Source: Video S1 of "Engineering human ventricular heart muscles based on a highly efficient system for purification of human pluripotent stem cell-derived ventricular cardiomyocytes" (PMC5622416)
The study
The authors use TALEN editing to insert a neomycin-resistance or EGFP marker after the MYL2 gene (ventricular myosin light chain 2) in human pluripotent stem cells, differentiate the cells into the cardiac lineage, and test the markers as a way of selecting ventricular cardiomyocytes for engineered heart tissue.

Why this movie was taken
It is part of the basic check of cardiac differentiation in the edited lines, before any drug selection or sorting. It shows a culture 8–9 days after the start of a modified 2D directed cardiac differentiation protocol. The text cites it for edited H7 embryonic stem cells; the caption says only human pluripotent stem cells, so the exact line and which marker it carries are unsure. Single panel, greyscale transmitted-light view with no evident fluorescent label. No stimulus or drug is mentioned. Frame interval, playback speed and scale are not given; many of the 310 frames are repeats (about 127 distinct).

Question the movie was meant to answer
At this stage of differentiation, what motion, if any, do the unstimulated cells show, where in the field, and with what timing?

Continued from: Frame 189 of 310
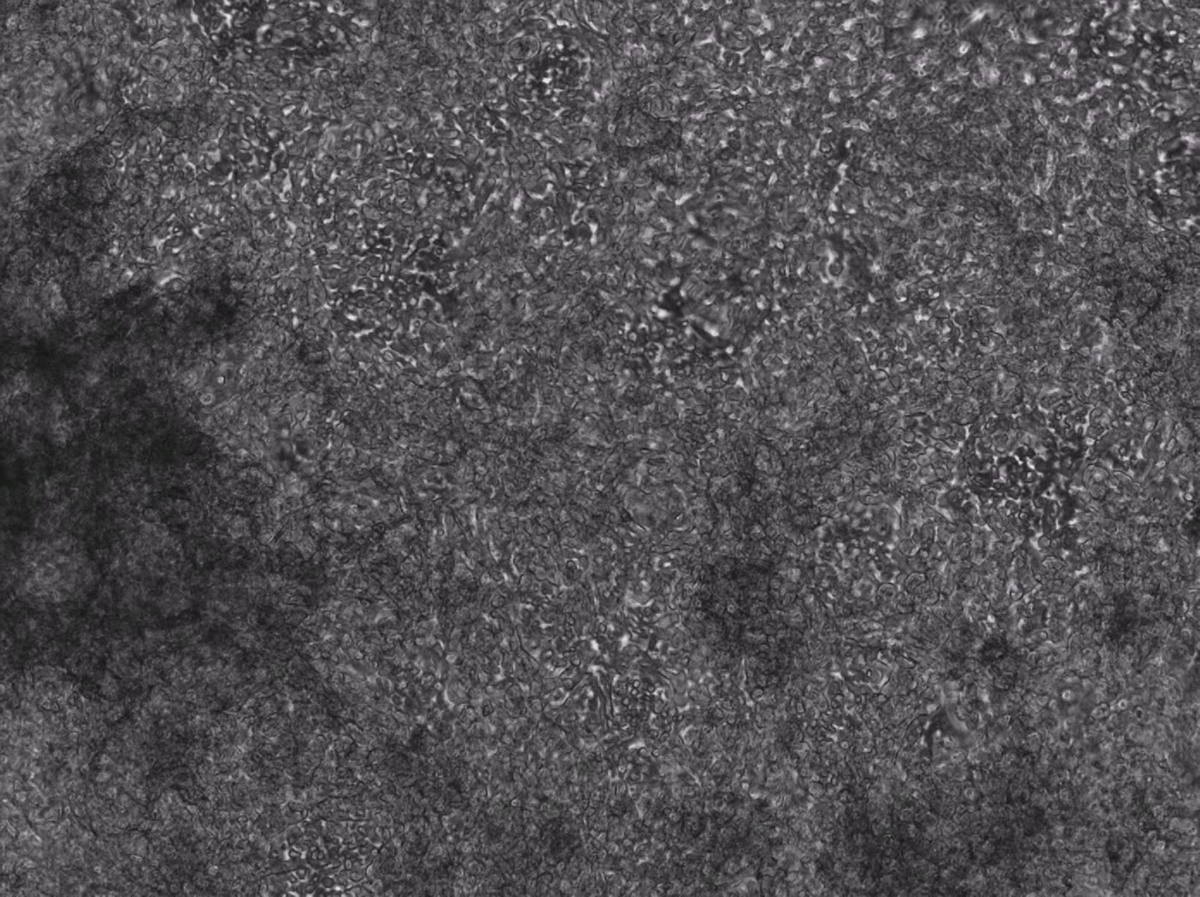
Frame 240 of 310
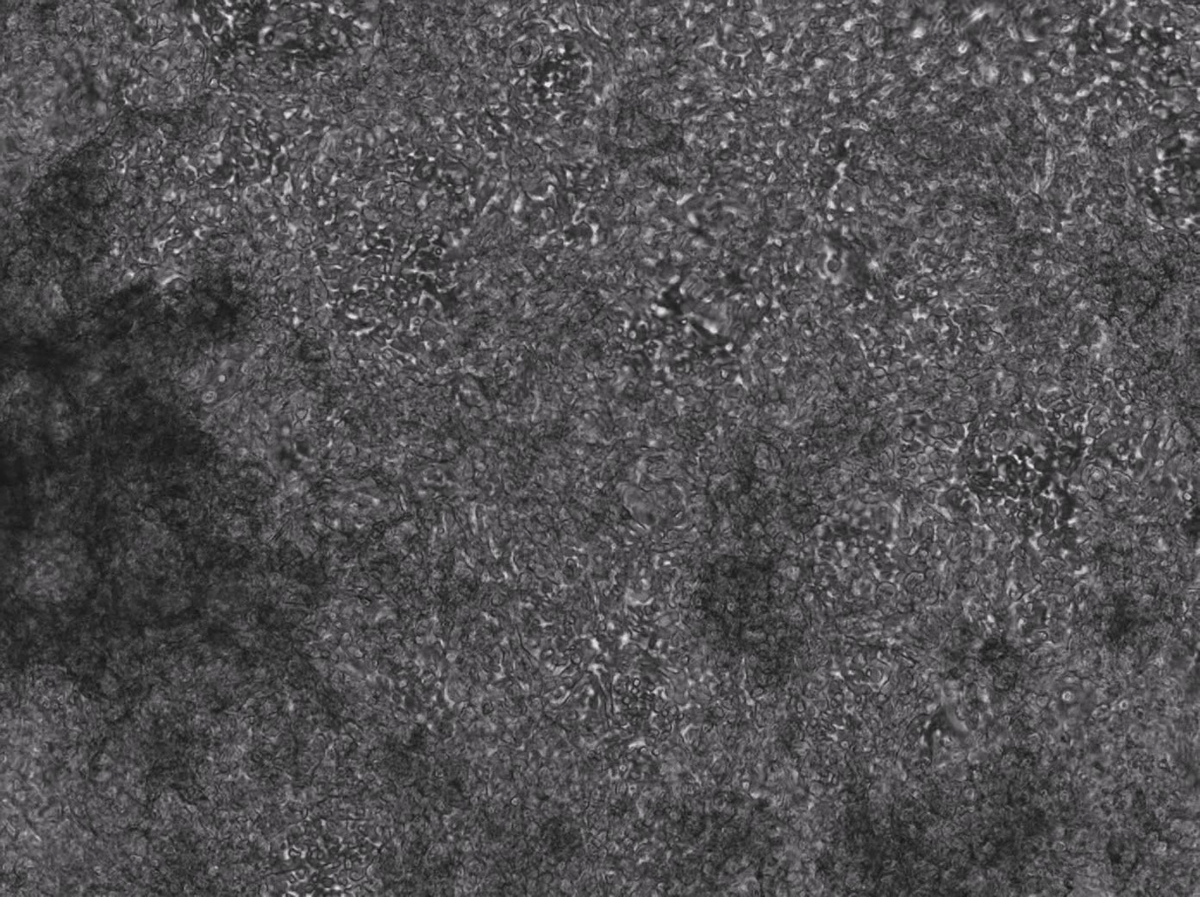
The sheet goes through a little more than one further cycle without changing its architecture. A shortening zone again forms at the upper left and top, crosses the middle and reaches the bottom, and by the end the next one occupies the upper sheet. The rounded cell upper right of the central cluster is near the top early on, low in the middle of the interval, and at the end back at the very top of its path, about a fifth of a cell width above where it began. The lower centre lags it. Held views make the movement jump, but every position fits the established rhythm, so the apparent holds are not rests and no beat is missed.

Myocytes must probably clear calcium and detach cross-bridges after each contraction, using ATP for both; if this failed, sustained tension should leave the sheet drawn in. No net migration, tearing or progressive shortening appears, though constant resting tension could be hidden. The fixed top-to-bottom order favours a coupled sheet over several unrelated foci, but it says nothing about ventricular identity.

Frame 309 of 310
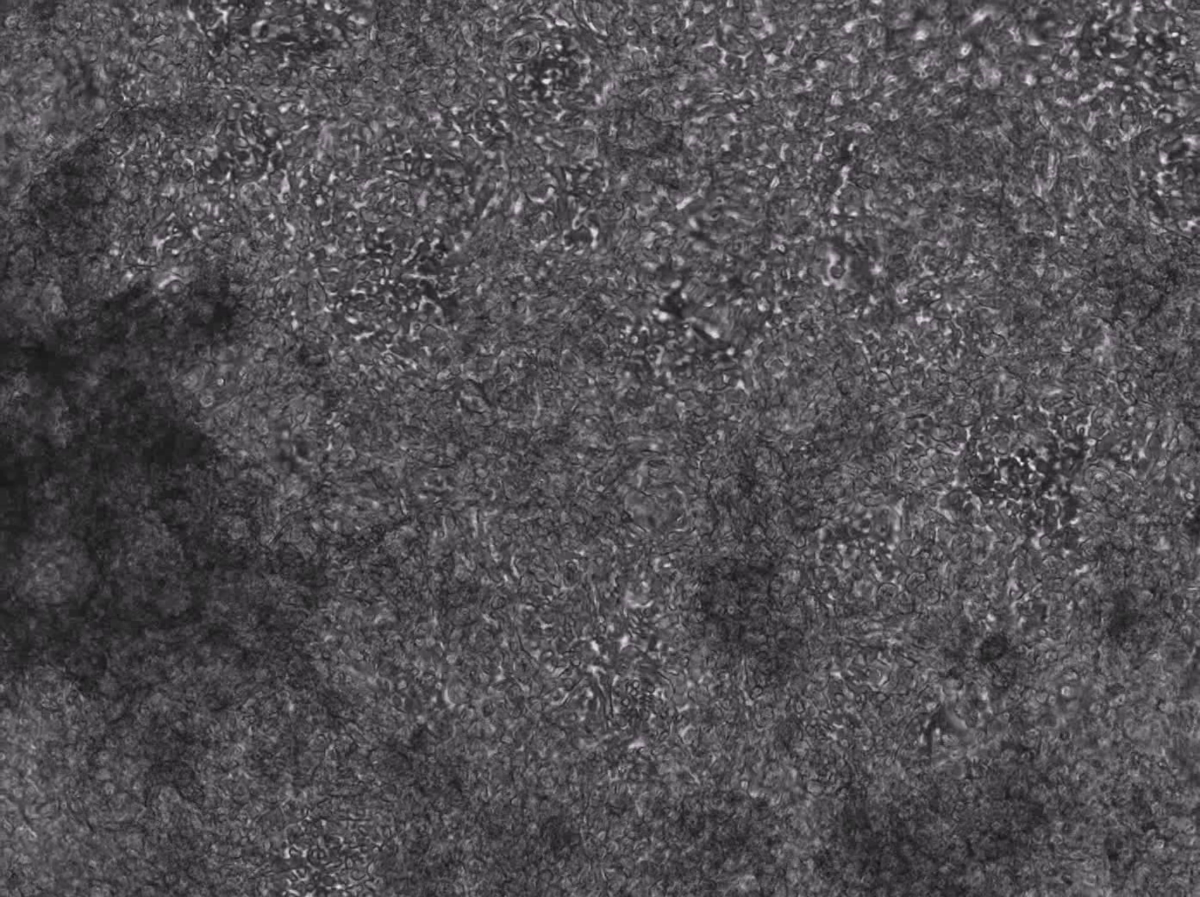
The sheet ends the movie still conducting waves of shortening from the upper left and top toward the bottom; a little under two cycles pass here. The rounded cell upper right of the central cluster starts at the top of its path, slides down, climbs to the top again, slides down once more and is already creeping back at the end. The central cluster moves by nearly as much and the dark-centred cluster farther right by somewhat less. The thick dark mass also moves, over roughly half the distance of most other tissue, and late relative to the neighbouring sheet. At the last frame the zone is reaching the bottom while the upper sheet has re-lengthened.

Small, recurrent, reversible motion with no known stimulus makes functional cardiac muscle likely by day 8–9, and the ordered sweep makes a coupled layer likely. Behind the zone, calcium is probably cleared and the layer re-lengthens before the next excitation. The mass's smaller motion may mean few myocytes, or myocytes working against a thick, stiff load. Absolute rate, electrical coupling and ventricular identity remain unknown.

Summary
By day 8–9 the sheet probably contains working, coupled cardiomyocytes: with no known stimulus, a wave of shortening sweeps it again and again. Each wave forms at the upper left, spreads along the top and travels to the bottom of the field. Tissue ahead of it is drawn toward the top, then slides back quickly as shortening arrives, and re-lengthens behind it. Most cells move about half a cell width, and local area shrinks by roughly 4–6% in the middle of the sheet. The thick dark mass moves about 60% as far as the rest. Cell neighbours persist throughout, so junctions and matrix carry the load elastically.

In other hPSC cardiomyocytes, spontaneous depolarisation admits calcium, calcium switches on actomyosin, and calcium removal allows relaxation. That cycle, passed from cell to cell, probably drives the wave.

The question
The movie answers most of this. The unstimulated sheet moves rhythmically everywhere in view, least in and below the dark mass. Cycles recur every 40.3 frames with almost no variation from frame 5 to 309; at the right margin the tissue is nearest the top around frames 15, 57, 97, 139, 178, 216, 259 and 300. Regions are not simultaneous. In the middle third, peak shortening takes about 24 frames to cross four-fifths of the field's height, and about 36 on the left, through the mass. The top therefore starts its next beat at about the time the last wave leaves the bottom. Held views (frames 18–26 and 180–230) are repeats, not pauses. Still unanswered are the real beat rate, because playback speed is unknown, which cells generate force, and whether any myocytes are ventricular. In another MYL2 reporter line, labelled cells were only 0.2% of cardiomyocytes at day 15 but about 55% at day 30 [PMC7862643].

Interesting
1. The wave is remarkably slow. If cells are about 15 µm wide and beat about once a second, which I am guessing, it travels near 1 mm/s, while even a cardiac cell line noted for slow conduction reaches about 41 mm/s [PMC6004038]. Young myocytes may be weakly excitable and coupled through sparse gap junctions, or mixed with non-muscle cells. Mechanical order need not follow electrical order: in one hiPSC sheet, contraction started at several sites although excitation swept one way [PMC7511828]. I am sure of the sweep, unsure of the cause. Voltage or calcium imaging, with and without gap-junction block, would test it.

2. One wave follows another almost without a gap, so excitation may come from a pacemaking focus beyond the upper left or circulate around a larger loop. No rotation centre is visible in the shortening pattern. Confidence is low for either. A low-magnification view of the whole well would tell; a single timed stimulus should reset a focus but might stop a loop.

3. The dark mass shortens less and the wave slows on that side. It may hold fewer myocytes, or myocytes working against a thick, stiff load. I am confident of the delay and smaller strain, not of the reason. Troponin T staining with calcium imaging, then laser release of tension, would separate these.

